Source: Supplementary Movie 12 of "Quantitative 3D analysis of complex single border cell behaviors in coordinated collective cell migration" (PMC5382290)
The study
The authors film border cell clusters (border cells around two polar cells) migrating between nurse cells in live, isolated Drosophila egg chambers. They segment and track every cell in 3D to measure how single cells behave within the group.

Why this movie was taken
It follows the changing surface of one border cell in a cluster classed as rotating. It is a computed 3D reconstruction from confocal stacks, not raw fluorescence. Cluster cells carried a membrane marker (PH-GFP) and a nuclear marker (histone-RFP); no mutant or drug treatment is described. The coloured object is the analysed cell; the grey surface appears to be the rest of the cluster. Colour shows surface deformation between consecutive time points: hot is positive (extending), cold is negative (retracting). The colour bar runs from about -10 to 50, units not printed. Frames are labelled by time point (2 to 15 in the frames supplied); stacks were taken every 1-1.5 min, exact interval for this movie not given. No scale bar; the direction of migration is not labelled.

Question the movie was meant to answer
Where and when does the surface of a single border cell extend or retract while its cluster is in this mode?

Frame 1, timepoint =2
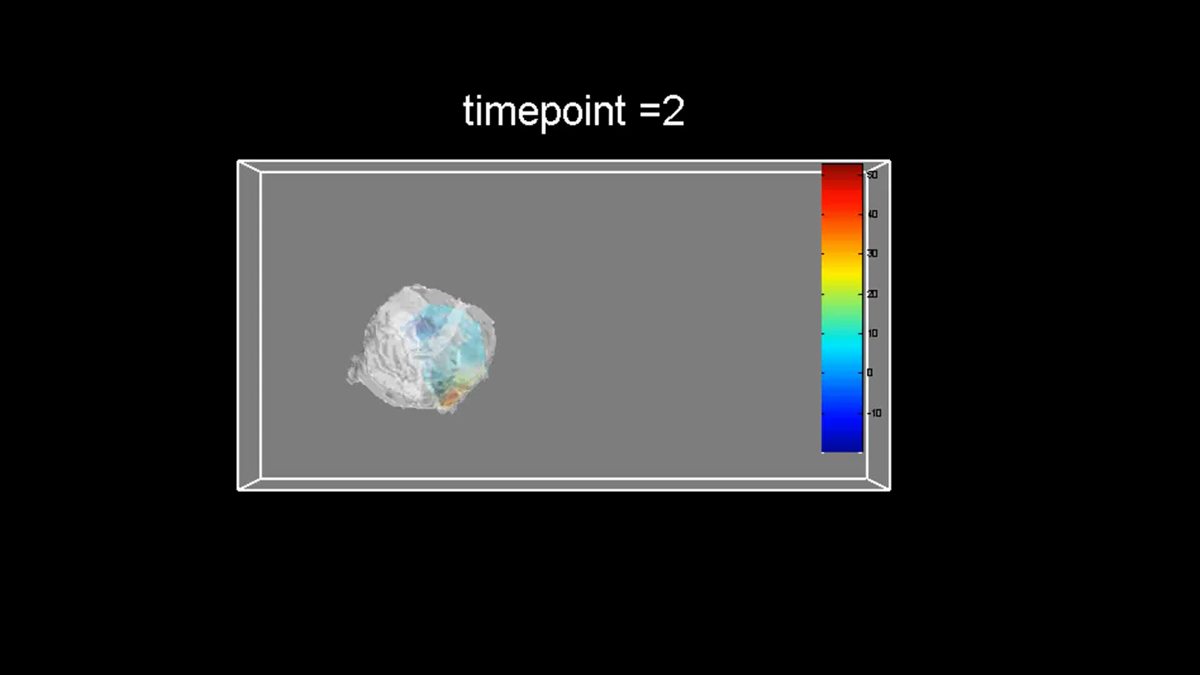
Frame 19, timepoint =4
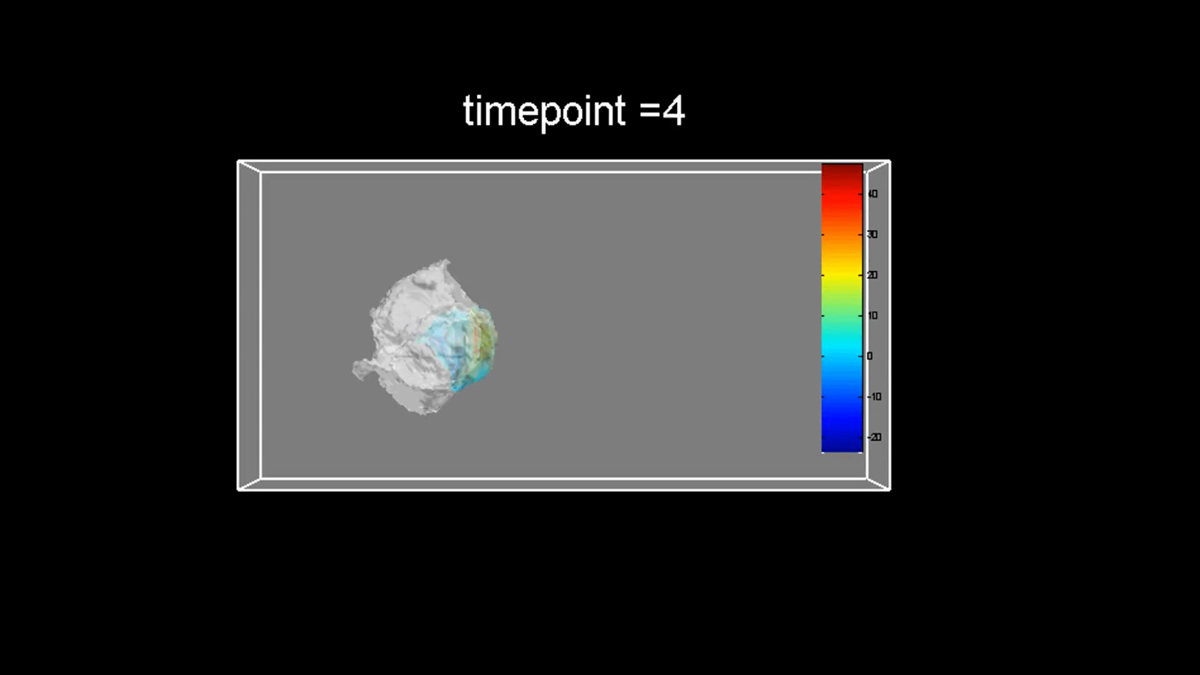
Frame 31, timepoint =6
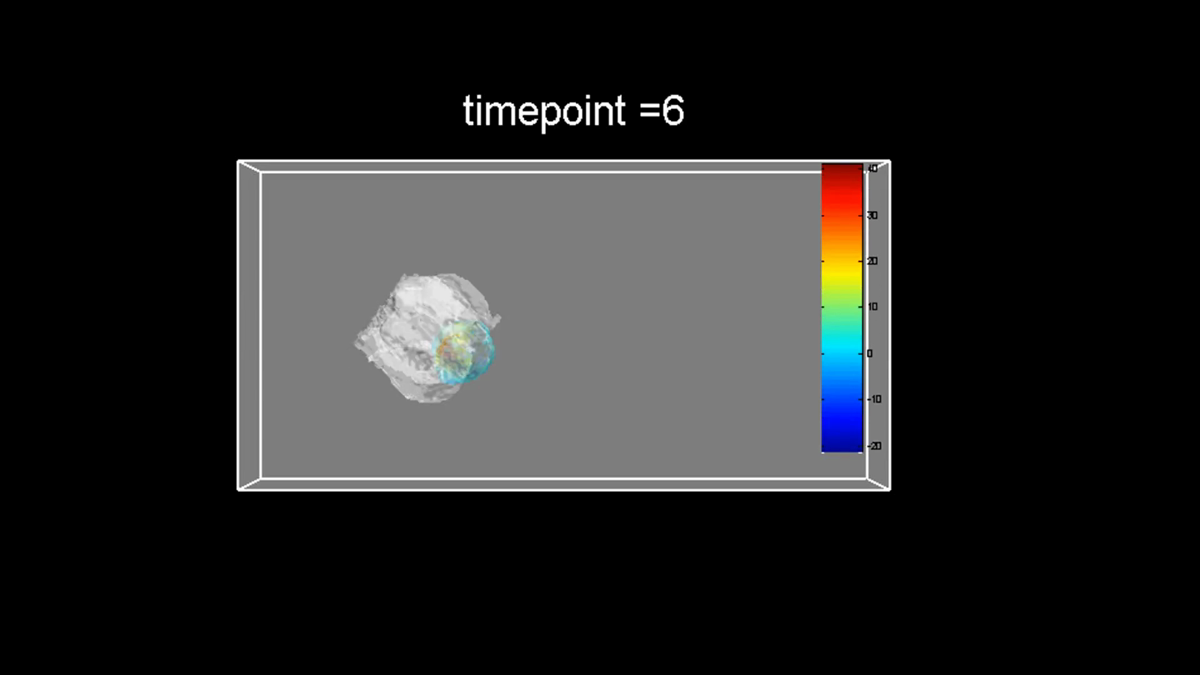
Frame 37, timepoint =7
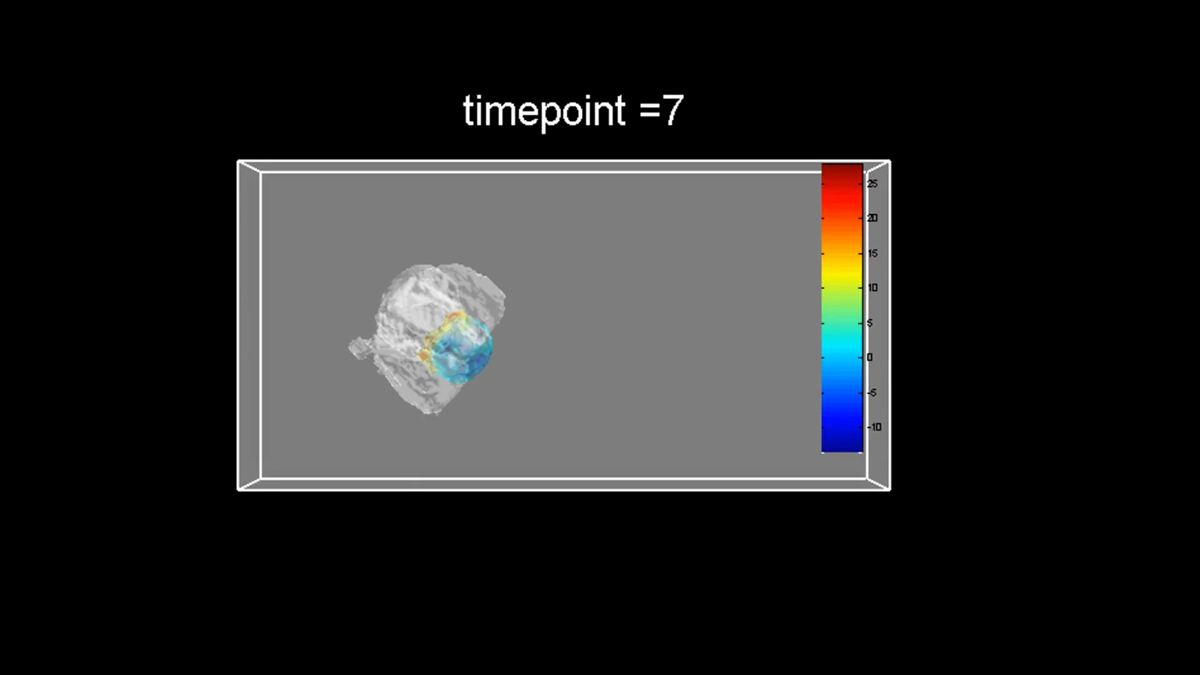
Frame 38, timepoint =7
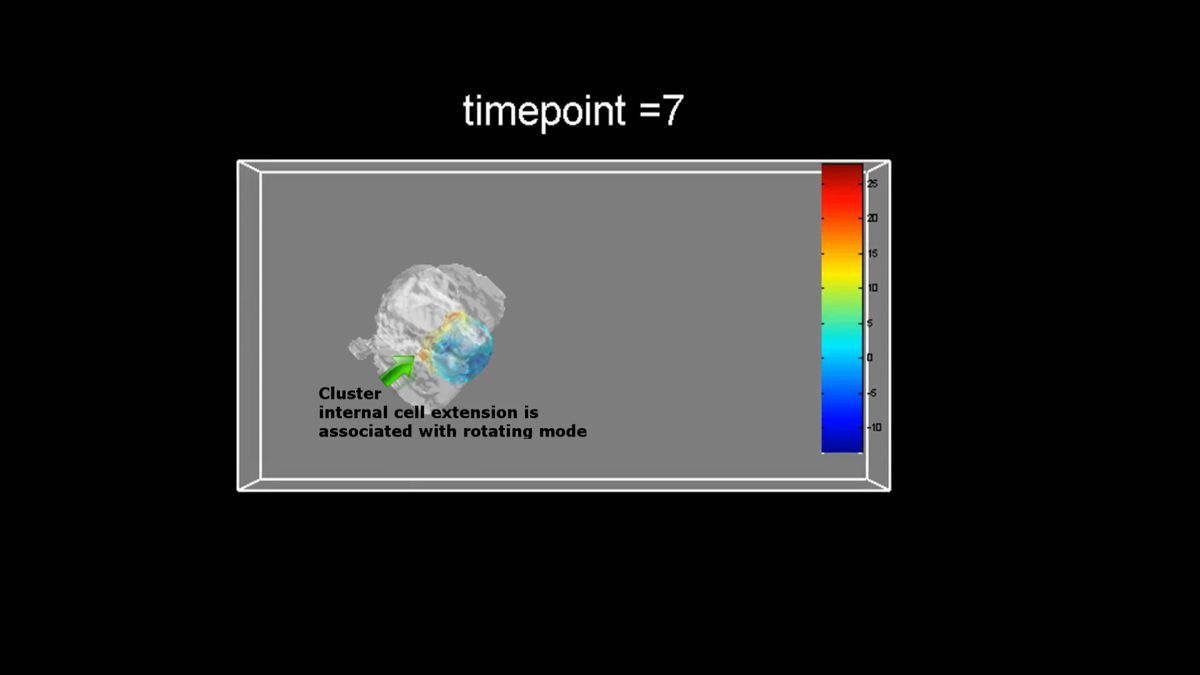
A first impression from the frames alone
Extension turns from outward to inward in step with the cell's own movement round the cluster. The tracked cell extends at an outer tip and then its outer face (time points 2-4), then mainly at borders with neighbours as it comes round the flank. The notes find extension always within about 65 degrees of its movement relative to the cluster. Either the cell crawls with its front facing the turn, or the deformation measure records carriage by the rotating group. In the second case the association between internal extension and rotation would be partly built into the measure. Low F-actin and myosin at border cell contacts in other work favours caution about active crawling.

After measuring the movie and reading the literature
Border cell "extension" colours partly record whole-cell movement
In one cell of one turning border cell cluster, the side coloured as extending faced the way the whole cell had just moved in 13 of 13 steps, as expected if movement is not removed before deformation is measured; whether the cell crawled or was carried cannot be told from this movie.

The deciding tests could not be run: removing whole-cluster rotation in 3D for every cell, and imaging actin at the internal margin. What follows therefore concerns what the colours measure, not what drives the cell.

Border cells migrate as a cluster that sometimes turns on the spot. The source paper colours one cell's surface by its change since the previous time point and links "cluster internal extensions" with rotation. The first reader saw extension move from the outer face to borders with neighbours, and asked whether this is crawling or carriage.

The shift is seen. Hot regions lie 9-16 px from the cluster outline at time points 2-4 and 32-47 px inside at 6-13, but return to 16 px at 14. The cell is veiled by grey at first and later unveiled, so it probably comes round the limb and "inward" is probably tangential (inference). The colour gradient lies within 65 degrees of the cell's own past step in 13 of 13 steps; relative to the cluster, 12 of 13. Using only the hottest tenth, the counts are 12 and 11. "Always within 65 degrees" of cluster-relative movement is thus too strong, though that alignment is also well beyond chance.

Boundary colours follow distance to the cell's previous outline (r=0.78), fall to 0.34 once centroids are aligned, and reach 0.64 from translation alone. Translation beats shape in 11 of 13 steps. The Methods describe no registration. A simulated rigid cluster without protrusions gave the paper's ordering: correlation 0.96 rotating, 0.55 running, against 0.80 and 0.51. So alignment alone cannot separate protrusion from carriage.

Several results go against a purely kinematic reading. Real advance exceeded translation in 13 of 13 steps, at least 1.5-fold in 8. Shape beat translation at time points 5 and 15. In the running movie, where alignment with the past step repeats over 37 steps (24 degrees), translation and shape fit equally (0.50 each). Movie 10 gave two usable steps, one aligned and one at 90 degrees. The paper's angles are larger than rigid motion predicts, and my simulation has one parameter set and 25 trials per condition. A crawling cell moves its own centroid too.

The paper shows the alignment (Fig. 6c,e,f) but, in the passages read, no rigid-motion control. Keyword searches found no critique. What remains is a caution about the measure, resting on one cell, and a clear test: realign each cluster, recompute deformation for all cells, then image actin at the margins.

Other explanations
1. Active crawling with the front facing the turn: fits every map, since crawling and carriage give the same lab-frame colour. For: real advance exceeds rigid translation in 13/13 steps; cluster-relative alignment also non-random (40 vs 83 deg); rims reach between neighbours at tp7, 8, 10. Against: nothing decisive; no actin signal. Some contribution about 0.65; main contributor about 0.35.
2. Passive carriage by the turning cluster: fits lab-frame alignment, and the rigid simulation orders the paper's statistics correctly. Against: shape residual above. Rotation of the cluster was not measured here. Main contributor about 0.35.
3. Cluster translation alone: gradient vs cluster step 62 deg, p=0.06; about 0.05.
4. Display or segmentation artefact: scale changes are real, but direction survives per-time-point decoding and lag controls; about 0.05 for direction. Magnitudes and hidden peaks stay unreliable.
5. Extension predicts the next step: 57 deg, p=0.09; not supported, about 0.1.

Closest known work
Nearest, opened: PMC5382290 (source). Same: positive deformation aligns with rotation. Different: read there as protrusion associated with rotation; what is left as new is only the caution that an unregistered measure gives some alignment by itself, with one cell and a toy simulation behind it.
PMC9556596 (passages opened): F-actin and Rac1 at protrusions, peripheral cables and contacts; passages seen do not address cluster rotation or this measure.
PMC13128136 (passages opened): force model treating the cluster as one body, omitting rearrangement within it.
Not opened, abstracts only: PMC9576270 (follicle cell protrusions), PMC8129793 (tumbling clusters after nonstop loss).
No critique of this measure found; the search covers titles and abstracts only. That front advance and translation are the same in an unregistered frame is general knowledge.

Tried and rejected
One fixed colour scale: rejected. Segmentations that failed and were redone. Next step as organiser: p=0.09; radial direction: p=0.43; cluster translation: p=0.06. Positive-over-negative asymmetry as proof of active fronts: not decisive, as rigid simulation gives 9.4 vs 6.7, though the movie's scale is more asymmetric (roughly 1.4 to 4 fold). Movie 10: only two clean pairs. Movies 4 and 8 (rotating nuclei and cells) were not opened, so cluster rotation was not measured independently. In the first draft I named tp4 among steps poorly explained by translation; the right ones are tp5, 6 and 15. That draft also left out that translation and shape weigh equally in the running movie.

